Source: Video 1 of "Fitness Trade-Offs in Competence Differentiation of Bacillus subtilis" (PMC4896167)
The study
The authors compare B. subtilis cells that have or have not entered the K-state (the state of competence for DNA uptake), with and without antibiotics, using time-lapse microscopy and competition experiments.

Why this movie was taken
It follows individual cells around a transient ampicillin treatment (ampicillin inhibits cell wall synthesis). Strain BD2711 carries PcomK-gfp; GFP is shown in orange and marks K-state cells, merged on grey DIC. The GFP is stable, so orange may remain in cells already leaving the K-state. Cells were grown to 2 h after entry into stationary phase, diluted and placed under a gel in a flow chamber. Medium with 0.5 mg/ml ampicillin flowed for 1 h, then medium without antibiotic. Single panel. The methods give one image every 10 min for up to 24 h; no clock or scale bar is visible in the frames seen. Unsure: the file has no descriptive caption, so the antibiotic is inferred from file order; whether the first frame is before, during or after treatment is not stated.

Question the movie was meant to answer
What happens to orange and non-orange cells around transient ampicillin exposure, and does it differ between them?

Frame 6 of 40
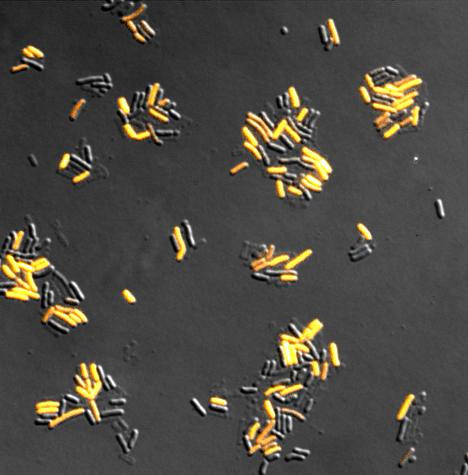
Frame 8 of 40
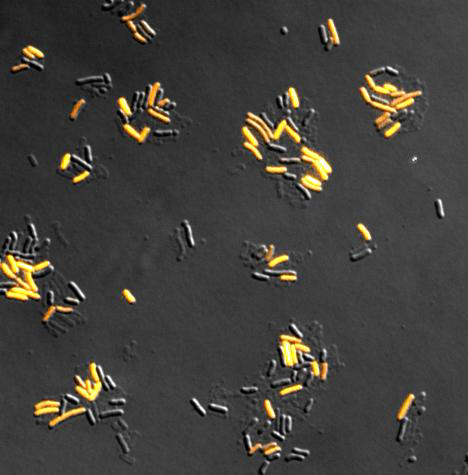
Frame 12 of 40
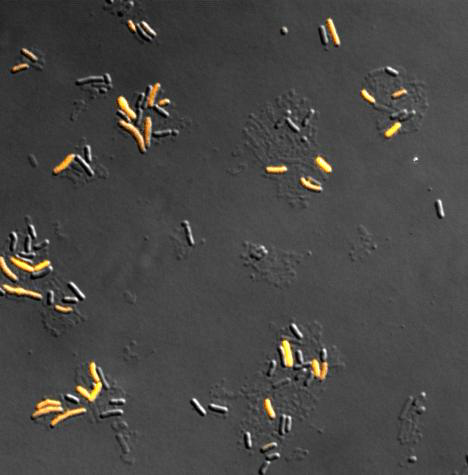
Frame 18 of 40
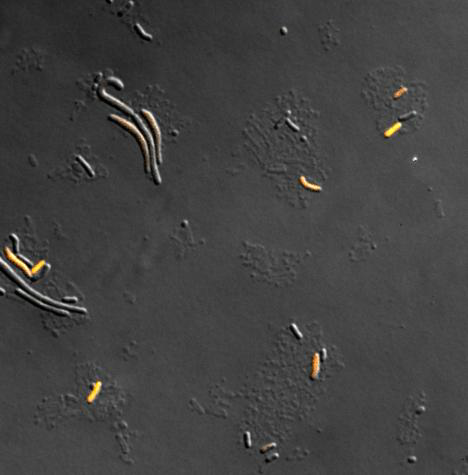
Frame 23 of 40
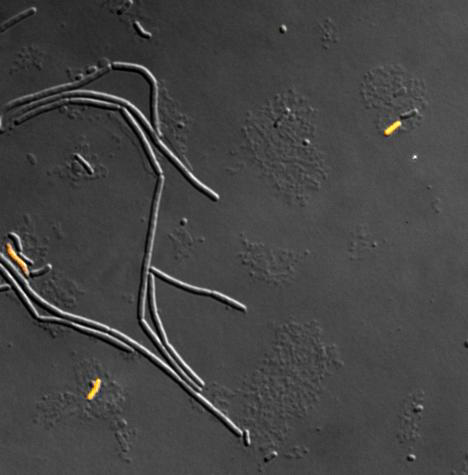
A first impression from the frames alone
Every traceable founder of in-field regrowth carries PcomK-GFP history, despite near-equal killing of both states. Seen: from about frame 9, a few GFP-positive rods elongate and dim, and their filaments become the dark chains that dominate by frame 23. I could follow no non-expressing rod into regrowth. Lysis removed similar fractions of both states by frame 8. Inference: K-state history may act on damage tolerance or exit from arrest rather than on resistance to lysis. This is more specific than simple arrest-based protection. The founders are very few and come from only two clusters, so chance or shared ancestry could explain the bias.

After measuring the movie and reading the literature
Cells that regrow after ampicillin were competence-state cells
After a short ampicillin treatment, 5 of 5 bacteria that could be followed from the start of this one movie into lasting growth had been in the DNA-uptake (competence) state, which is the result the source paper itself plots.

First, what could not be tested: there is no second ampicillin movie, no comK-null or untreated movie, and no raw channels for per-cell lysis times. Everything below about cells is from one field.

Ampicillin blocks wall synthesis, so growing rods burst and arrested rods may outlast it. In B. subtilis the K-state (competence) brings growth arrest. Did the few cells that refill this field come from that state, despite equal killing?

The first half holds, narrowly. Five of five founders that can be followed from early frames into filaments are orange beforehand: three in the upper-left cluster and two beside the left edge. They lengthen from about frame 9-10 while GFP fades, as growth dilution would predict. I followed no dark rod into regrowth. At frame 13 roughly 28 orange and 36 dark cells look intact, so about 5/28 against 0/36 regrow. Two clusters and probable sisters make this weak by itself, and later filaments enter from outside. At least one other orange rod lengthens and then disappears (a check and the supplied frame 14).

The second half does not hold. By current colour, orange area falls faster than dark, which would argue against protection; but dying orange rods often turn grey before they become ghosts. Scored by colour at frame 2, orange-origin material is more often intact at frame 8 (0.74 against 0.55) and frame 11 (0.49 against 0.37), with no difference by frame 13. So 'recovery rather than lysis' lacks its premise, though an added recovery effect is possible.

The other movies use different drugs. In the erythromycin movie a rod dark throughout regrows, so dark founders would be seen, and exclusivity is not general.

The source paper already reports this. Figure 4A is this very cluster with arrows on the orange founders; Figure 4B plots regrowth of about 20% of K-state and 1% of non-K cells among 12,000. The text says non-K cells lysed with higher probability. Figure S6 shows faster killing of a comK mutant than of the hyper-competent rok mutant, and competitions mostly agree, although S7a and S8 show little early gain at some doses and strains. A later paper treats K-state tolerance as established, and competent cells are known to stay growth-limited for over 90 minutes in fresh medium. That arrest is the cause is untested here.

Verdict: a real, ordinary observation that is the movie's intended message, joined to a mistaken claim of equal killing. Open: whether K-state cells that escape lysis also recover better.

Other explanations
(1) Chance plus shared ancestry: five founders, two clusters, about half the cell area orange. It could produce this movie alone (naive 0.01-0.03 before kinship), but not the paper's counts. About 5% as the full explanation.
(2) K-state acts on recovery or damage tolerance and not on lysis (first reader). Against the exclusive form: lysis gap at frames 8-11 and the paper's text. For a recovery component: convergence at frame 13 with about 5/28 against 0/36 regrowing, and the paper's 20-fold regrowth gap, larger than the lysis gap here. But dark rods that look intact may already be dead. About 25% as a contributor, about 5% as the whole story.
(3) Colour-scoring artefact: unlikely; all five founders are bright before growth, and a dark founder is readily seen in the erythromycin movie.
(4) Resistance mutation: the paper reports that regrown populations did not grow when returned to the drug.

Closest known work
PMC4896167 (opened): the nearest; same finding, same movie and same cluster, with counts. Left as new: only a rough time course of lysis by colour origin in one field.
PMC5118428 (opened, passages): later paper stating K-state growth arrest and antibiotic tolerance as established, citing Nester and Stocker 1963, Johnsen 2009, Hahn 2015 and Yuksel 2016; no single-cell ampicillin regrowth in the passages read.
PMC4474612 (opened, passages): after dilution into fresh medium competent cells stay growth-limited for more than 90 min, through ComGA and MreB; same arrest, no drug challenge in the passages read.
PMC6265299 (opened, passages): antibiotic sensitivity and wall teichoic acids in competence; nothing on K-state survival in the passages read.
Hahn 2015, Johnsen 2009 and Nester and Stocker 1963 were not opened; known only as cited in checks.

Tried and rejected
Area decay by current colour made orange cells appear to die faster; replaced by fate by origin after close-ups showed orange rods turning grey before ghosting. A check returned no output and was rerun as a check. Drift and repeated frames were checked: no shift in frames 1-22, frame-to-frame difference always above 2.8. A jump at frame 31 comes long after the events. A field-edge origin for the left-cluster founders was rejected: both are visible in the field early. Three literature searches on K-state tolerance and two on persistence and penicillin found no closer paper than the source.

